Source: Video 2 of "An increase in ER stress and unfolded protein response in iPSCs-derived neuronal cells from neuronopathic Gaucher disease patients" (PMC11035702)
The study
The authors differentiate human iPSCs from a healthy volunteer (Control) and from two patients with type-3 (neuronopathic) Gaucher disease (GD3-1 and GD3-2, homozygous GBA1 L444P) into cultures of neuronal cells, and compare the lines, including how the endoplasmic reticulum (ER) handles calcium.

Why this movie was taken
It is one of six calcium recordings. Living cells in a 96-well plate, 7 days after plating, are loaded with the calcium dye Fluo-8 (shown in grey; brighter when intracellular calcium rises) and imaged in HBSS on a confocal microscope. The tests use 10 mM caffeine, a ryanodine receptor agonist, added during recording; some wells are first treated for 30 min with 40 µM cyclopiazonic acid, a blocker of the ER calcium pump. The caption does not say which line or treatment this file shows; with three lines and two conditions, it may be GD3-1 with caffeine alone or Control with cyclopiazonic acid, but this is unsure. Single panel. Recording rate is given as 2 Hz; no clock, scale bar or time of caffeine addition is given.

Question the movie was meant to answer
Does the calcium signal change during the recording, and if so when, in which cells and for how long?

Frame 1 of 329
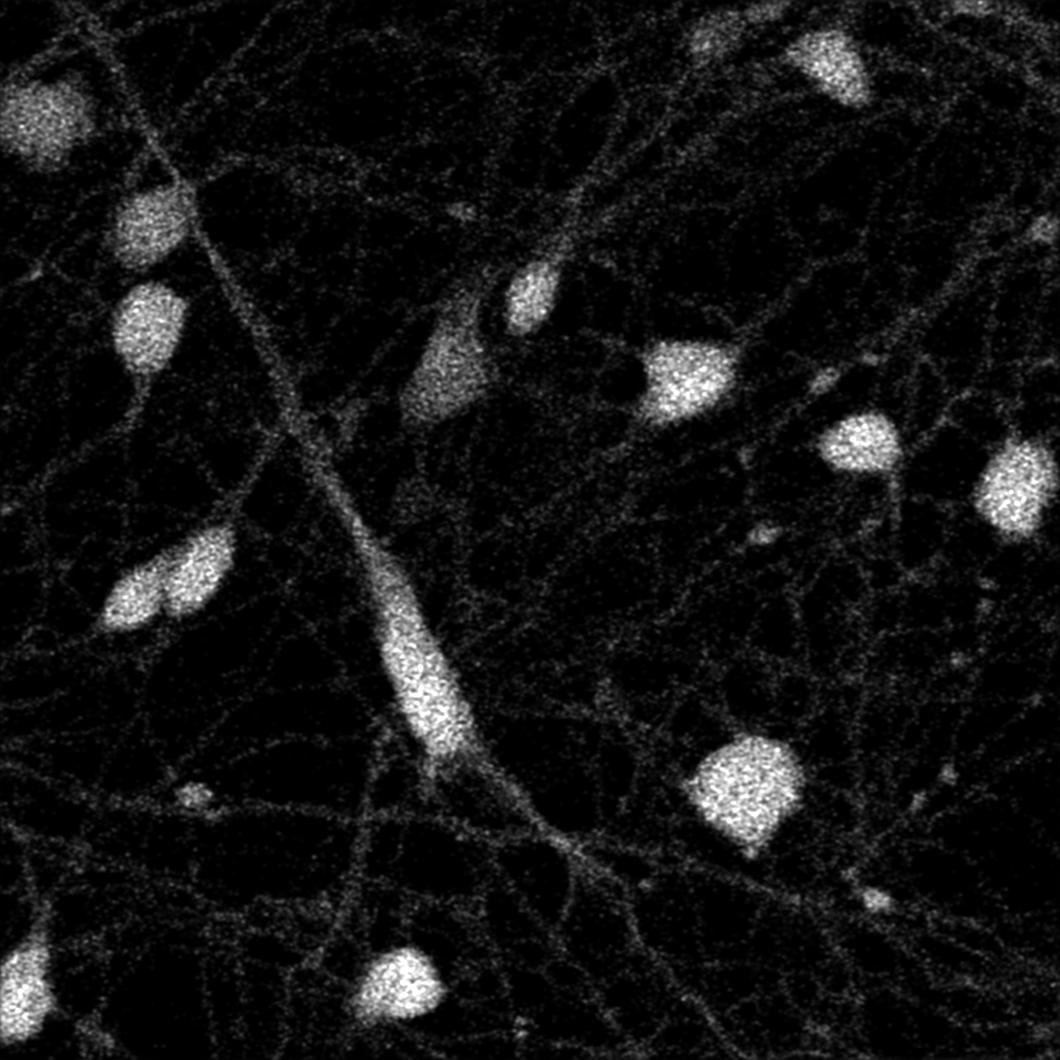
These neurons keep resting cytosolic calcium very low, probably near 100 nM, while SERCA pumps load the ER to concentrations thousands of times higher. Ryanodine receptors in the ER membrane are the release gates. Caffeine makes them open at resting calcium, so a filled store should empty into the cytosol as a rapid Fluo-8 rise, which pumps and exchangers then clear. Cyclopiazonic acid stops SERCA while leak continues, so a pretreated store should have little left to release. The test therefore reads out both store content and release. In Gaucher neurons, L444P glucocerebrosidase misfolds and is partly retained in the ER, and glucosylceramide builds up; work in other Gaucher models links this lipid to exaggerated ryanodine-receptor release.

The culture looks neuronal and intact: rounded or tapered somata sit in a mesh of fine neurites, and one large spindle-shaped cell extends thick processes from both ends. Cell bodies retain dye, which argues for intact membranes and working esterases. Their signal differs from cell to cell, but Fluo-8 is not ratiometric, so loading, thickness and focus may explain this as well as calcium. Neurites look dim largely because they are thin. This is probably the pre-caffeine baseline, but a single frame cannot show whether calcium is steady or whether the stores are full.

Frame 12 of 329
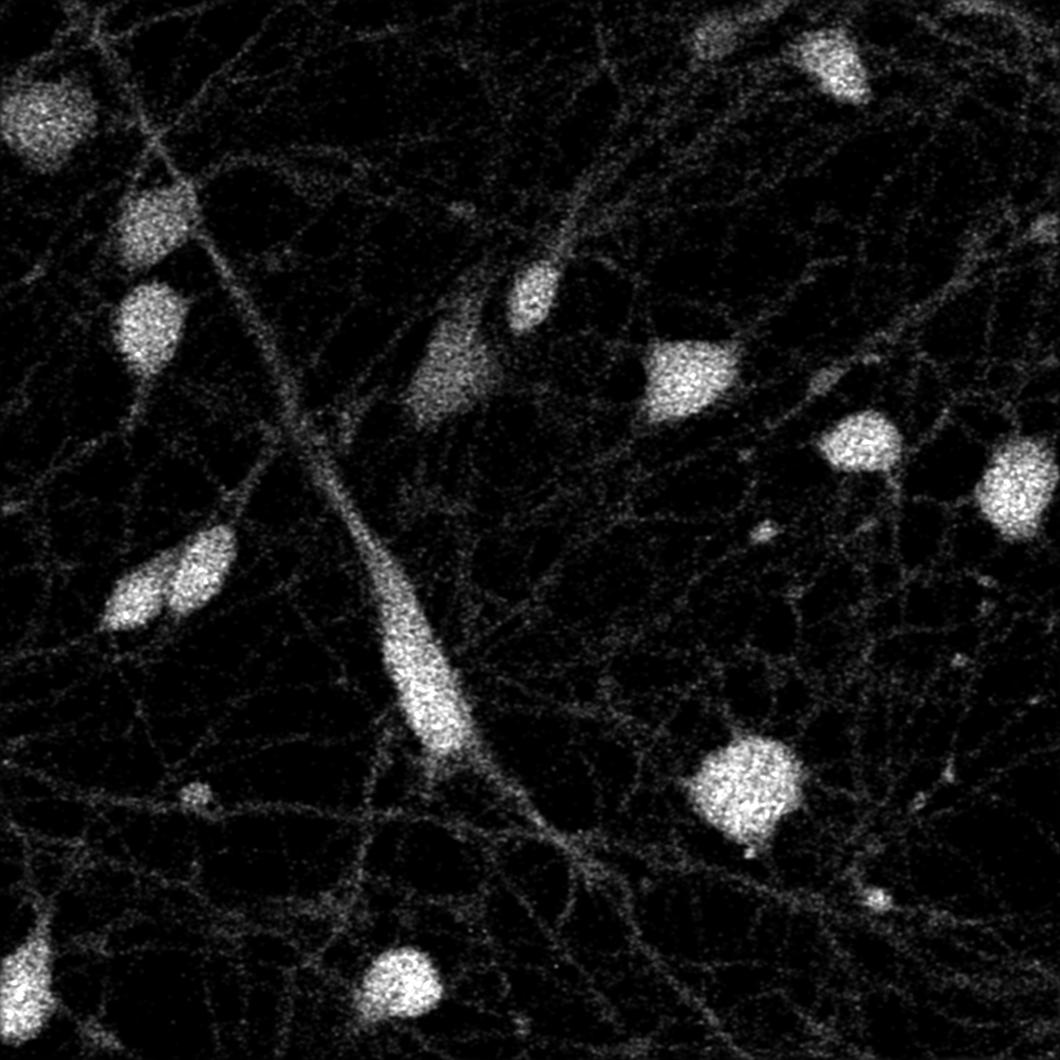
Cytosolic calcium holds steady across these neurons for about 5.5 s at 2 Hz: no soma brightens or dims beyond frame-to-frame noise, and no wave runs along the spindle-shaped cell or its processes. Calcium entry and ER leak are therefore probably balanced by extrusion, plus SERCA uptake if the pump is not blocked. The cells show no spontaneous transients or synchronous network bursts here, though a few seconds is too short to call them silent, and single action potentials could escape a somatic Fluo-8 signal at this rate.

The ranking of bright and faint somata also persists, so the bright cells were not simply caught mid-transient in the first frame; dye loading, thickness, focus or a stable resting difference remain possible. This supports the baseline reading: caffeine has either not arrived or not yet acted. It does not reveal the treatment, because SERCA-blocked cells can also settle to a flat baseline after 30 min.

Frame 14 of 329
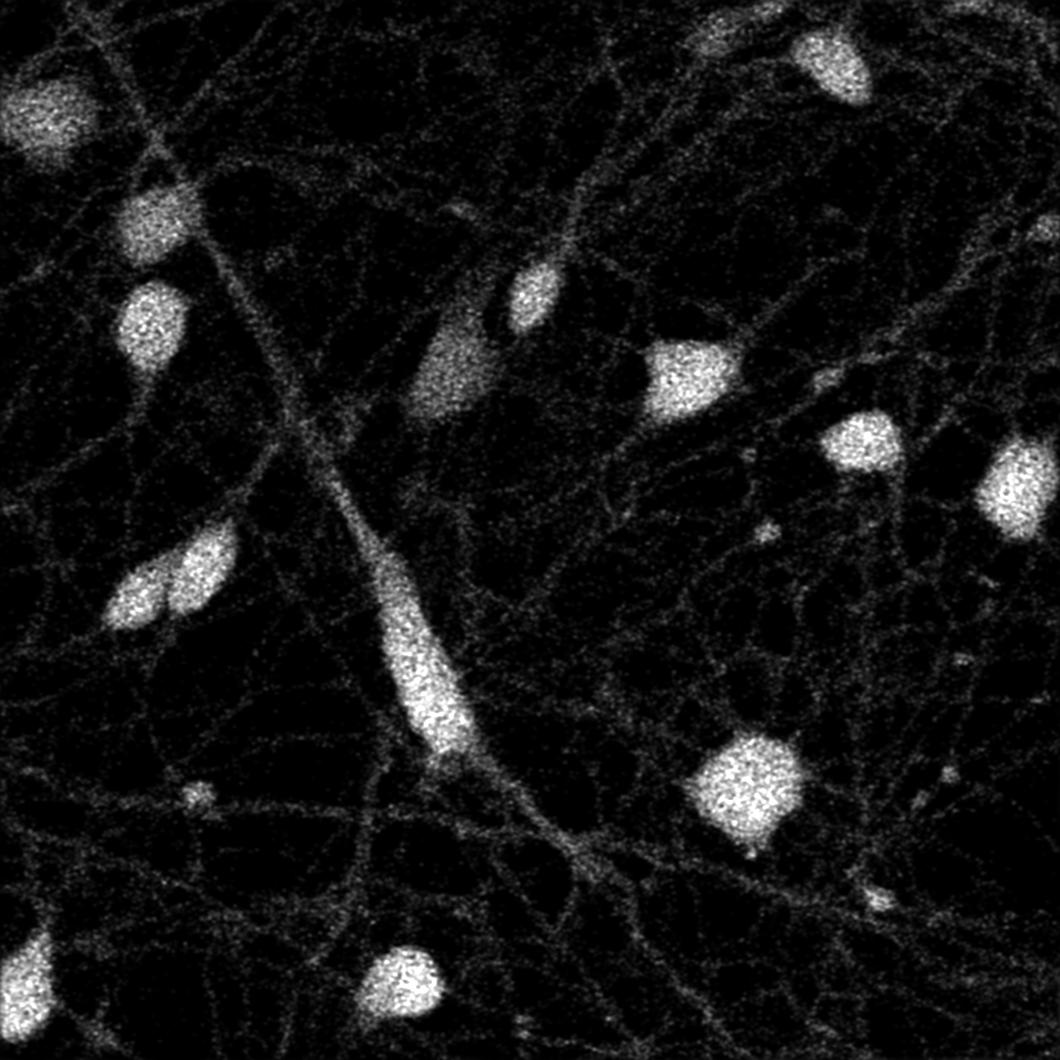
The neurons probably still hold cytosolic calcium near baseline over this further second, but the culture has been disturbed. All the cells and their neurites shift sideways together by about 0.2% of the field width, and most somata gain 2-5%, the large round cell nearly 7%, just beyond their earlier scatter. The broad tapered soma does not gain.

Neurons cannot crawl in unison within a second, so the substrate or the liquid above it has moved, and a slightly different optical slice could account for the small gain. A first trickle of ER calcium is possible too. Similar displacements fall between about 5 and 12 s in most of the study's other recordings, so liquid added to the well, probably the caffeine solution, is a reasonable guess. The caption does not give the time, so the guess stays open.

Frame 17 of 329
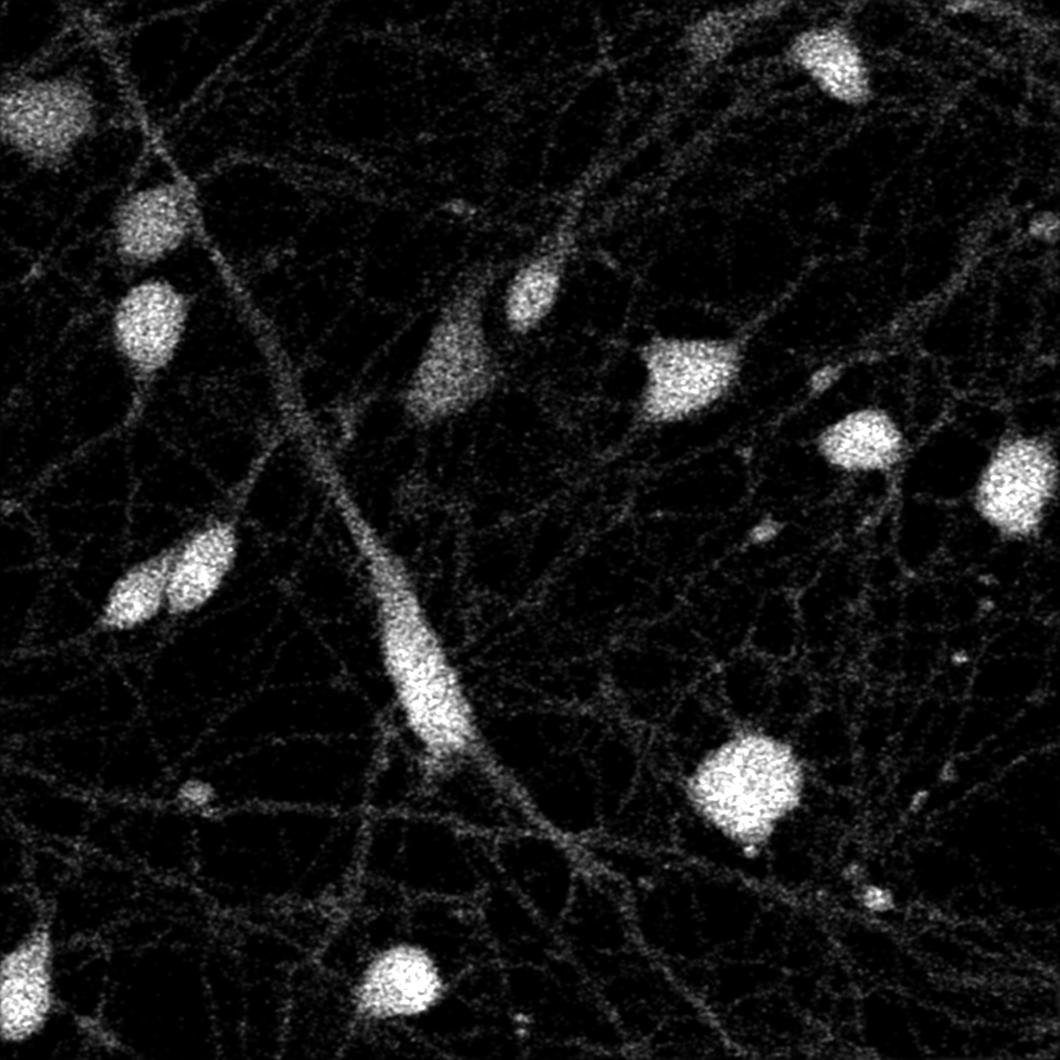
Nearly all the neurons brighten together at the end of this 1.5 s, by roughly 5-18% over their starting level. The large round soma gains about 15%, the spindle-shaped cell about 6%, and even the faint broad tapered soma about 6%, so this is well beyond the grain of the signal.

A rush of ER calcium through ryanodine receptors would lift many somata at once, as here, and caffeine may just have arrived. Two things count against accepting that yet. Most of the gain comes in a single half-second step while the culture is still displaced from its starting position, and the thin neurites gain much less than the somata. A change of optical slice through cells of different height would do both. Released calcium should keep rising, or take seconds to clear; a gain that vanishes in one frame would be mechanical. Nothing here separates a SERCA-blocked culture from an untreated one.

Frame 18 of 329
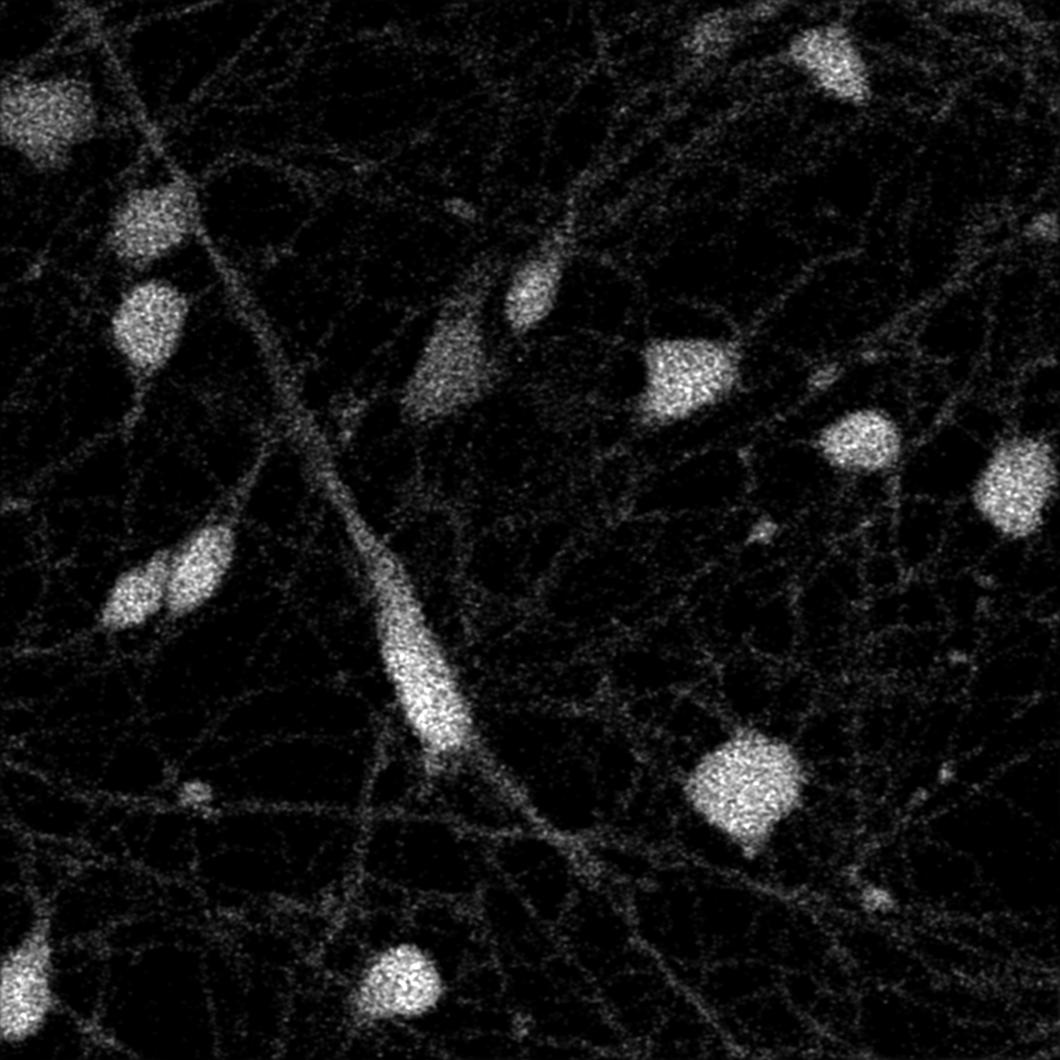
The neurons do not go on to release ER calcium. Every soma drops in this single half-second step, from 5-18% above its starting level to 6-16% below it. The large round soma, the angular cell, the paired cells and the faint broad tapered soma all take part, and the neurites fall by about 8%.

Pumps and exchangers usually need seconds to clear a somatic transient, and they should not take calcium well below rest in every cell at once. The brief brightening and this drop are therefore better read as one mechanical event: the culture is still displaced sideways, and it has probably also moved up or down through the optical slice. Added liquid would do this. Caffeine can itself alter the fluorescence of some dyes, which could contribute to the dimming. Store content remains untested.

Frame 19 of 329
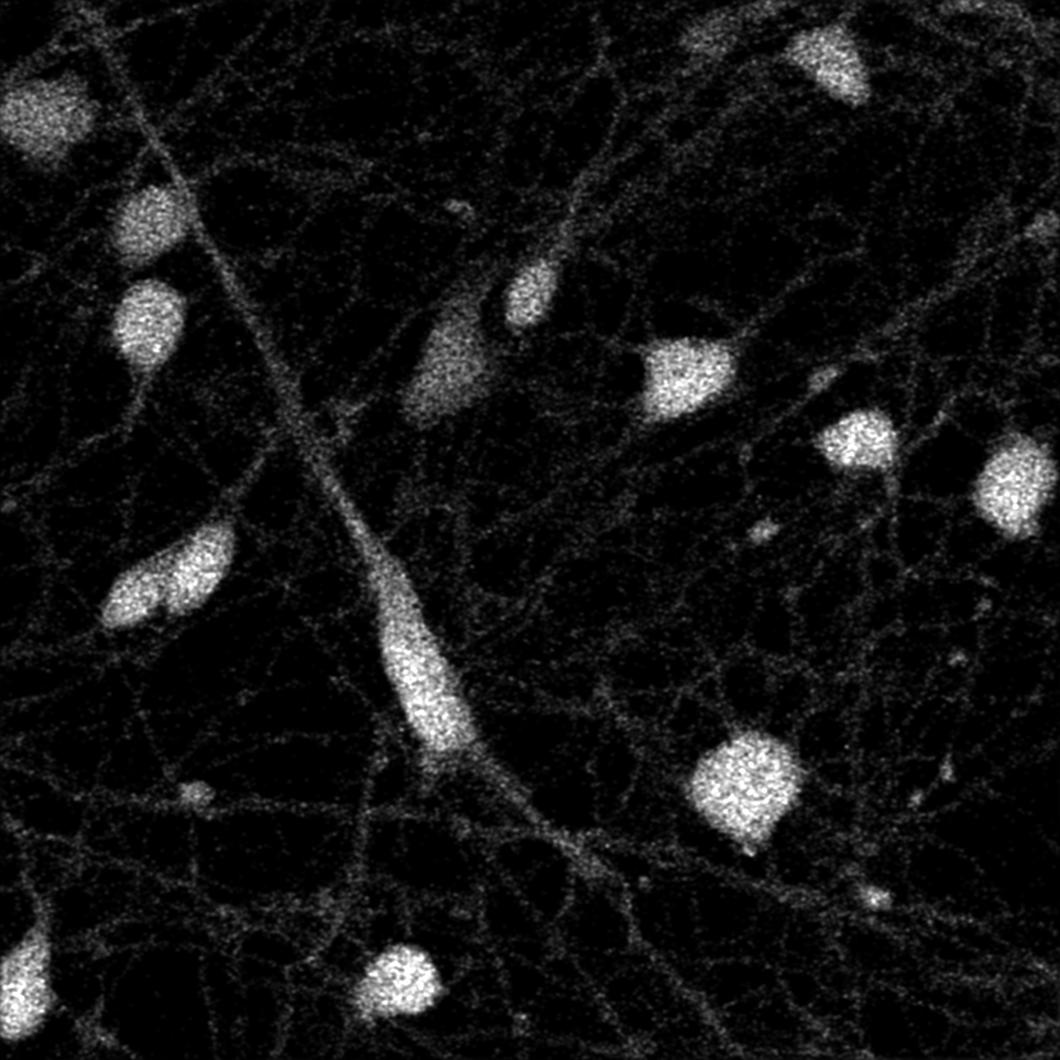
The neurons' cytosolic calcium is most simply read as still near baseline. Most somata recover much of their signal in a single step: the angular cell and the large round cell come back to their starting level, and the broad tapered soma regains about half of its loss. The small tapered cell stays about 10% down and the spindle-shaped cell and the neurites about 4% down.

A true fall and recovery of calcium across unconnected cells within one second is unlikely, since extrusion and SERCA uptake usually act over seconds. The whole culture remains displaced from where it started, so cells at different heights regaining focus by different amounts is the better explanation. Such a quick recovery also makes a lasting effect of caffeine on the dye a poor explanation for the dip. Refocusing of this kind is not ryanodine-receptor release, which would need to climb past the earlier baseline and persist.

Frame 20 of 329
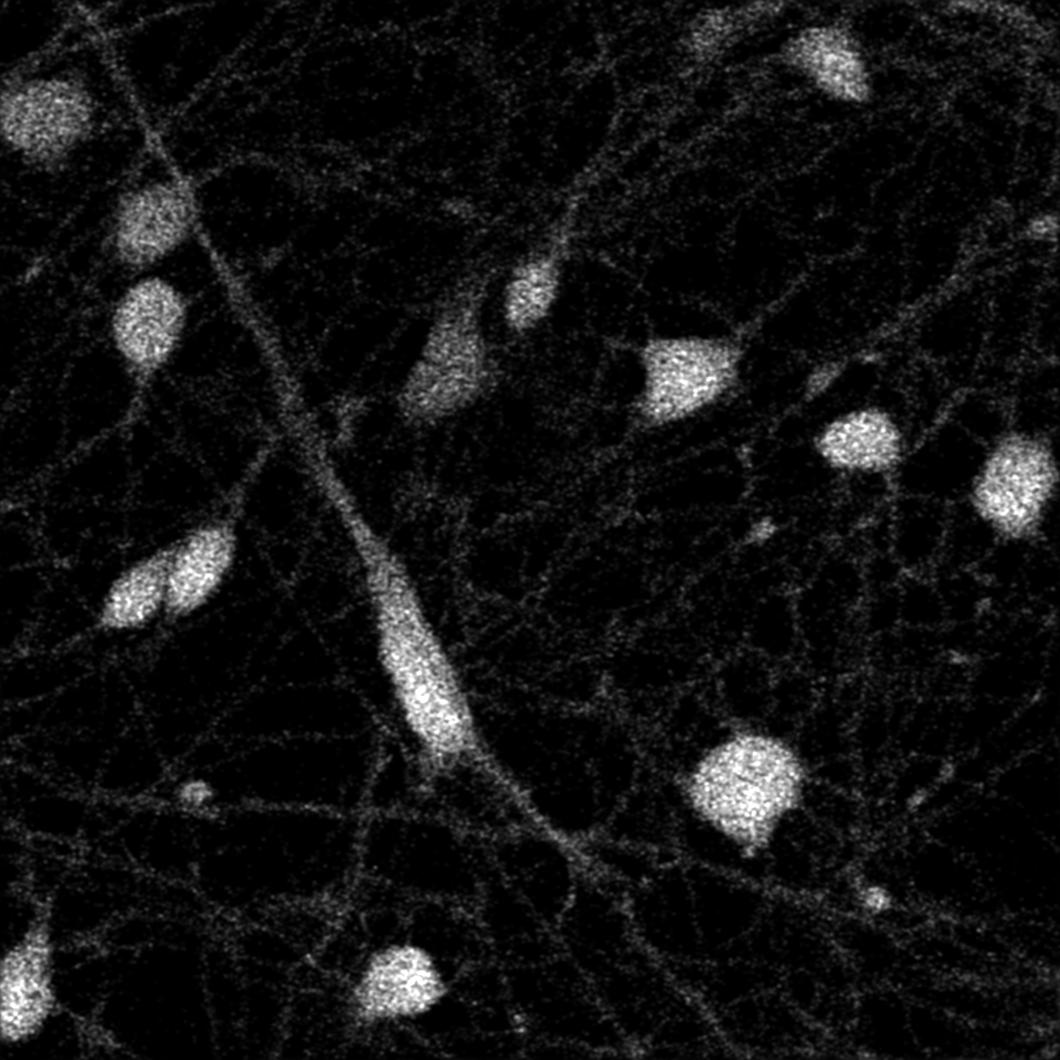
The neurons show no ER calcium release over this half second, because most somata dim again. The angular cell, the round cells beside the spindle-shaped cell's long process, and the cell to the lower left of the large round one lose about 5-8%, and the broad tapered soma loses about 3%. The paired somata and the large round soma barely change. Ryanodine-receptor opening on a filled store would push calcium the other way.

A second real fall within a second would need implausibly fast clearance in cells that have had no sustained transient. The culture is still displaced sideways, so repeated dimming and recovery fits a well that is still settling after a disturbance, moving the cells slightly up and down through the optical slice. Store content and SERCA status remain undetermined.

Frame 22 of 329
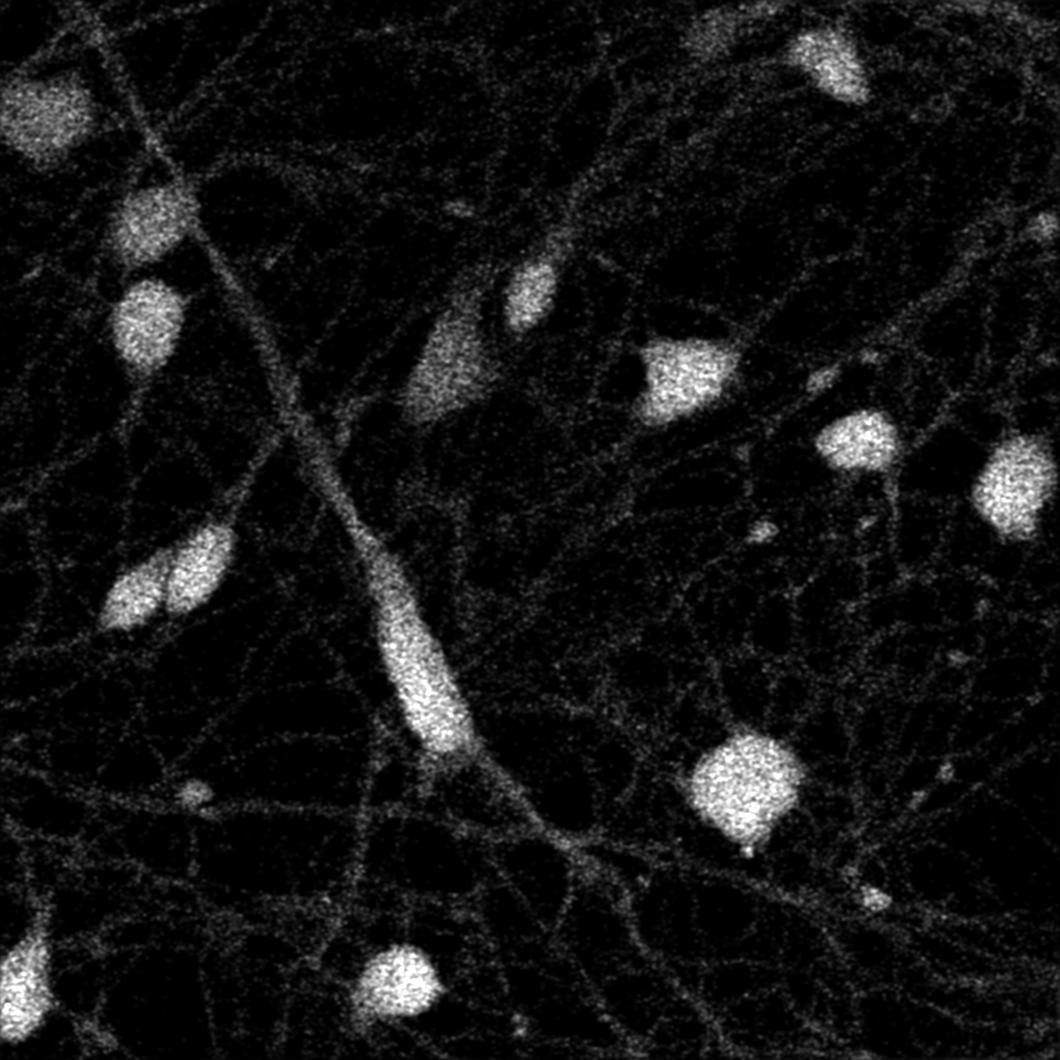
The neurons still show no ER calcium release over this second. Between these two moments most somata dim further, reaching 5-17% below their starting level. They then begin to recover together: the large round soma ends slightly above its starting level, the angular, paired and spindle-shaped cells within about 2% of theirs, and the small tapered cell and the broad tapered soma still 7-10% short.

The thin neurites dim and recover along with the somata, so the fall is not calcium moving from one compartment to another. The culture also remains displaced from its starting position, by about as much as before. A culture-wide loss and return of cytosolic calcium within a second would be too fast for pumps and exchangers, so vertical movement through the optical slice remains the simpler reading. The upturn needs to pass the old baseline and last before it counts as ryanodine-receptor release.

